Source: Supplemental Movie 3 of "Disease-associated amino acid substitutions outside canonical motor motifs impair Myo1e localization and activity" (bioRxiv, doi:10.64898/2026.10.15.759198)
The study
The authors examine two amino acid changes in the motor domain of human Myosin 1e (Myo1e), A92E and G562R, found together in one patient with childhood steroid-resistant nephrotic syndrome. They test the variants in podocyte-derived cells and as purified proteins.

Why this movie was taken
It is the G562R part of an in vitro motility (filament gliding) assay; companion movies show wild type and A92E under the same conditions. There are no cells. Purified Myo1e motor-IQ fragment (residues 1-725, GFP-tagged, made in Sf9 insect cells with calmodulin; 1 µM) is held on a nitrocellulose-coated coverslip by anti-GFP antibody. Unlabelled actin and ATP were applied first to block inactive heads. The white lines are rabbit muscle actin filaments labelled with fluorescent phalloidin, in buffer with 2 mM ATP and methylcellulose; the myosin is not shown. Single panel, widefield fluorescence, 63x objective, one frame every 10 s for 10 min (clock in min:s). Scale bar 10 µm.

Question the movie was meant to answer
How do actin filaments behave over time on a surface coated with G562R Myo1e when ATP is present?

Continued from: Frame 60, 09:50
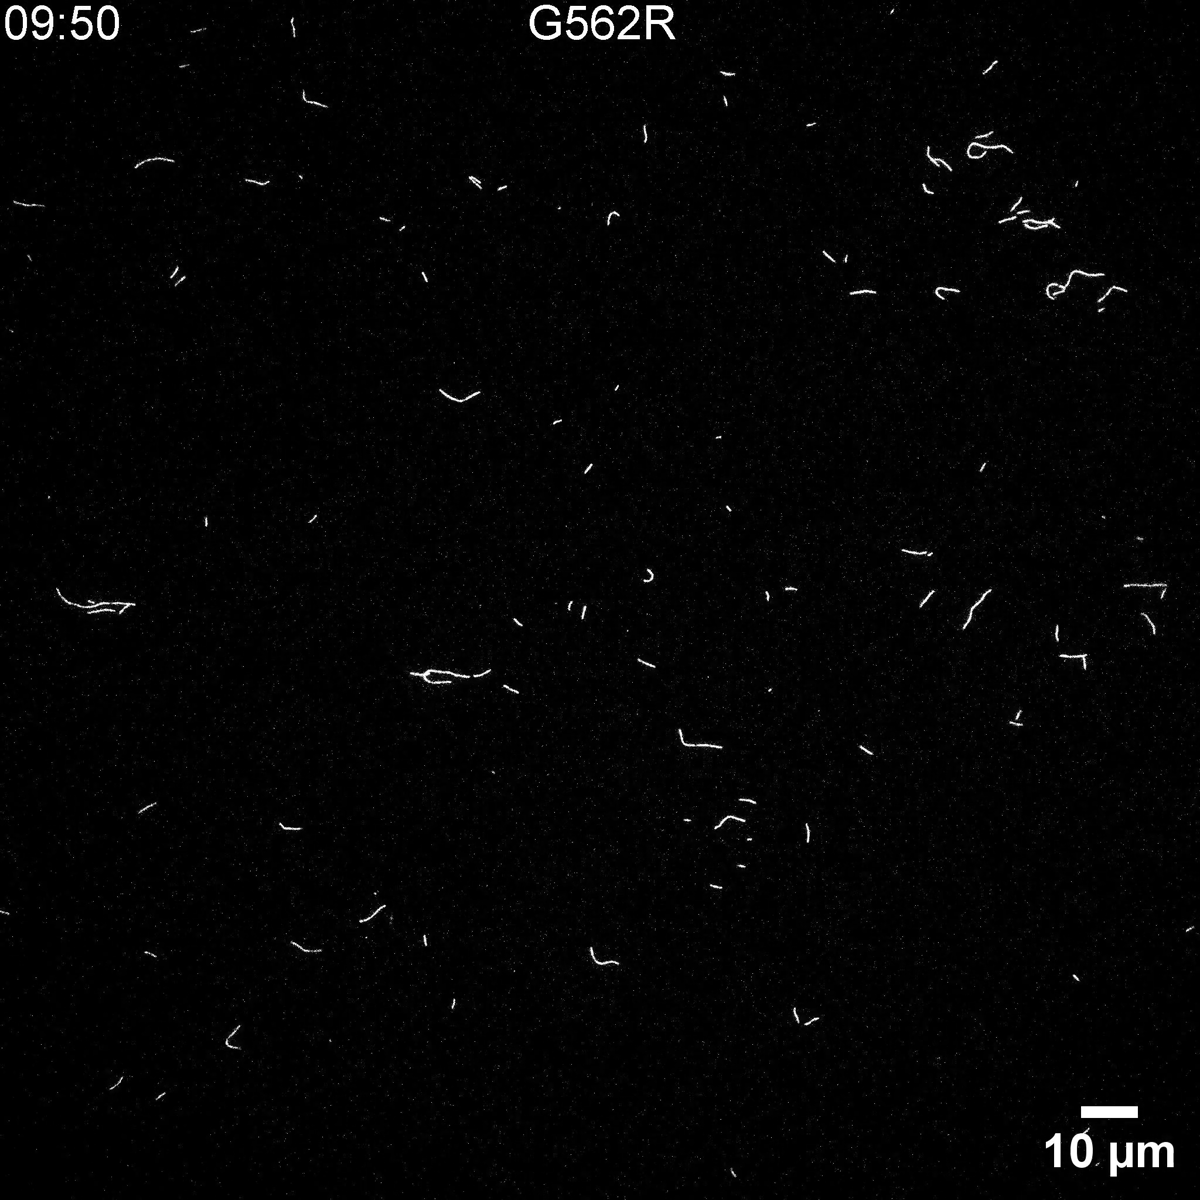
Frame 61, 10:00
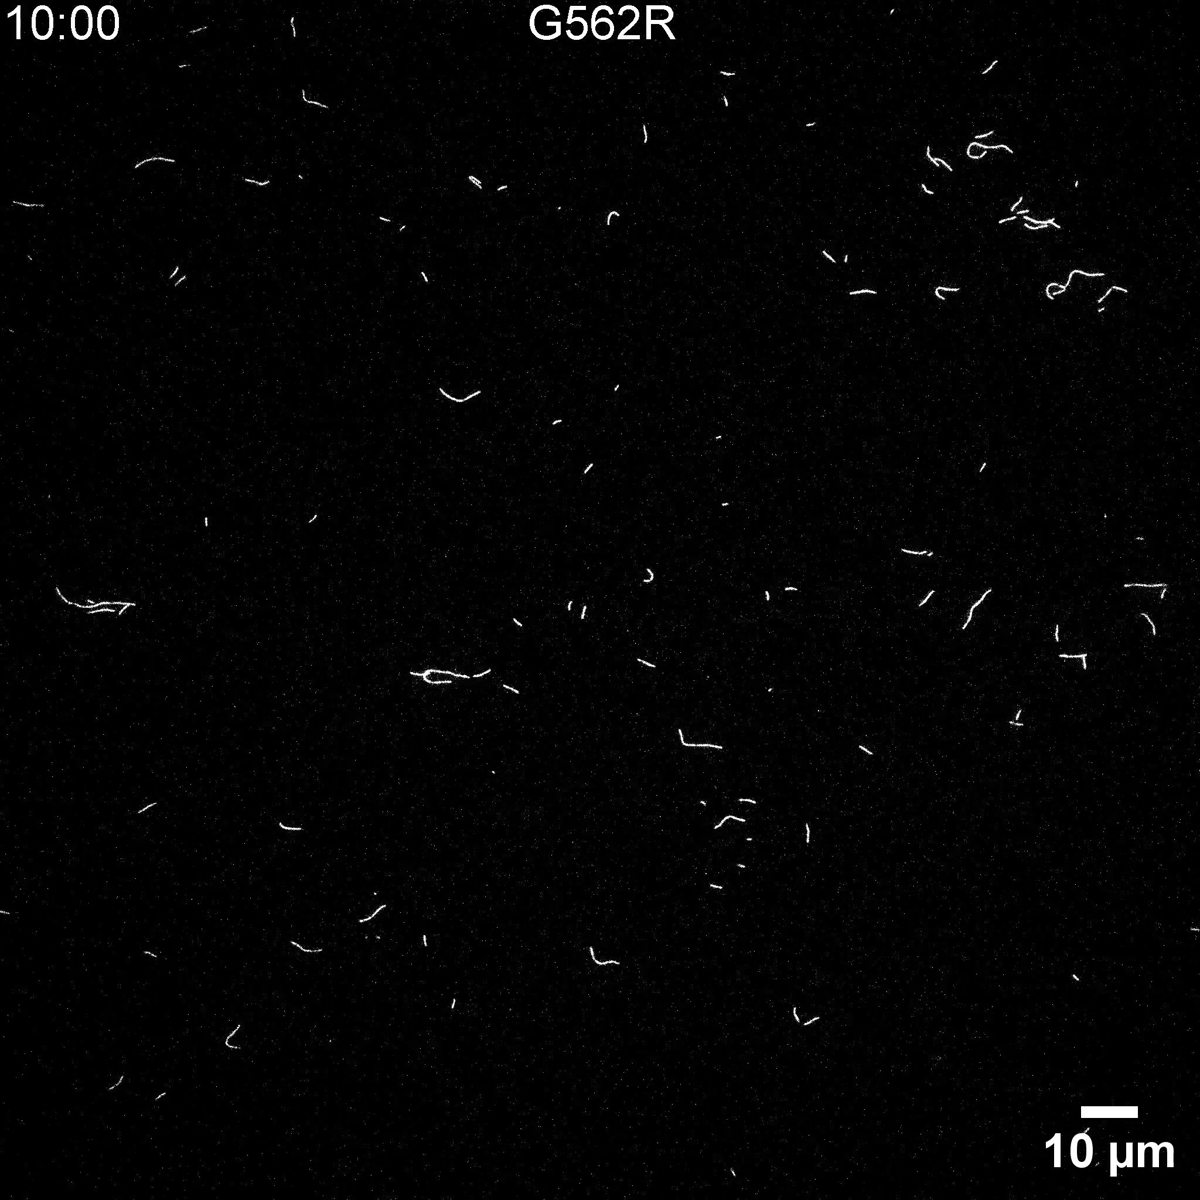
The G562R surface ends the movie without visible sustained transport: the long filaments remain on their tracks, and the two parts of the long looped filament stay where they broke.

A short filament left of the lower cluster offers the axis test that dot-sized pieces could not. It arrived only at 09:40 and had already shifted about 1.5 µm by 09:50; it now lies about 4 µm farther on, displaced obliquely to its earlier axis and roughly across its new one, while its neighbours stay put. If it is the same filament, diffusion with brief captures explains this better than gliding. Another short filament turns through a large angle near its site, as loose anchoring would allow.

In the upper-right group, the two ends of the opened narrow loop now stand well apart, leaving two strands side by side that stay at their sites. It probably snapped where it was most sharply bent; strain plus photodamage would suffice.

Thus G562R shows no productive motility under these conditions. In the companion wild-type movie, filaments do glide along their axes, mostly at about 0.2 µm/s, so the assay itself works. ATPase and actin-binding measurements, and a myosin-free surface, would help locate the defect.

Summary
Anchored Myo1e heads should use ATP to bind actin, swing their lever arms and release, pushing each filament along its axis. On the G562R surface, filaments were held but not visibly carried. From 00:00 to 10:00 the long filaments kept their tracks, limiting sustained gliding to about 1 nm/s or less.

Short filaments swivelled in place, and a few hopped micrometres within one or two frames. One dot-sized filament hopped at 04:20-04:30 and 06:00-06:20, held its new site for over three minutes, and hopped again by 09:40; another moved by 09:20. Such pauses and reversals suggest thermal motion, with release and recapture at sparse anchors. New filaments kept landing and staying, including one by 07:40, while others were lost, including a freshly broken piece between 04:30 and 04:40.

Filaments also broke, often at bends. A V-shaped filament had split by 01:40, a short filament cracked at 06:50 and shed half by 08:30, an arch kinked sharply at 07:10, a narrow loop opened at 09:40, and the long looped filament broke by 09:50. Many pieces stayed beside their partners. Bending strain and photodamage could explain these breaks without motor force.

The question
With 2 mM ATP, actin on G562R stays bound or confined near the surface without directed gliding. Comparing 00:00, 04:00, 06:50 and 10:00 shows this clearly: long, bent and looped filaments remain in place, while the movement of short ones is pivoting or abrupt displacement.

The companion wild-type movie supplies the positive control: roughly half to three-quarters of tracked filament steps are gliding, typically at about 0.2 µm/s along the filament's axis. A92E is mostly stationary, with a minority of moving, mainly short filaments. So G562R has lost the motility that wild type shows here, but the mechanism is only partly answered. The movie cannot separate bound heads that fail to stroke from weak binding, too few folded heads or nonspecific anchoring. The G562R field also carries less actin than either companion, which would fit fewer or weaker binding sites but could equally reflect loading or the chosen field.

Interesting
1. Broken pieces often stay side by side, as in the split V-shaped filament (04:00) and the looped filament (10:00). Each piece probably has its own anchor. Breakage is clear; its cause is uncertain. Wild-type filaments shorten more over ten minutes (median about 4.5 to 2.9 µm, against 3.5 to 3.0 µm here), so motor force may add to breakage there, although they start longer. Vary illumination and oxygen scavenging, with and without ATP and myosin. Light-dependent breaks would indicate photodamage; extra breaks needing myosin and ATP would suggest small forces.

2. Short filaments swivel while long ones stay fixed. This probably reflects few anchors per filament, with moderate confidence. Vary head density, quantify surface GFP and measure pivoting against filament length. If heads are the anchors, pivoting should fall as density rises.

3. Filaments land and stay for minutes in 2 mM ATP. G562R heads might release ATP-bound actin poorly, but nonspecific sticking is equally possible; confidence is low. Compare dwell times on G562R, wild-type and antibody-only surfaces across ATP and methylcellulose concentrations, and measure ATP-induced dissociation in solution.

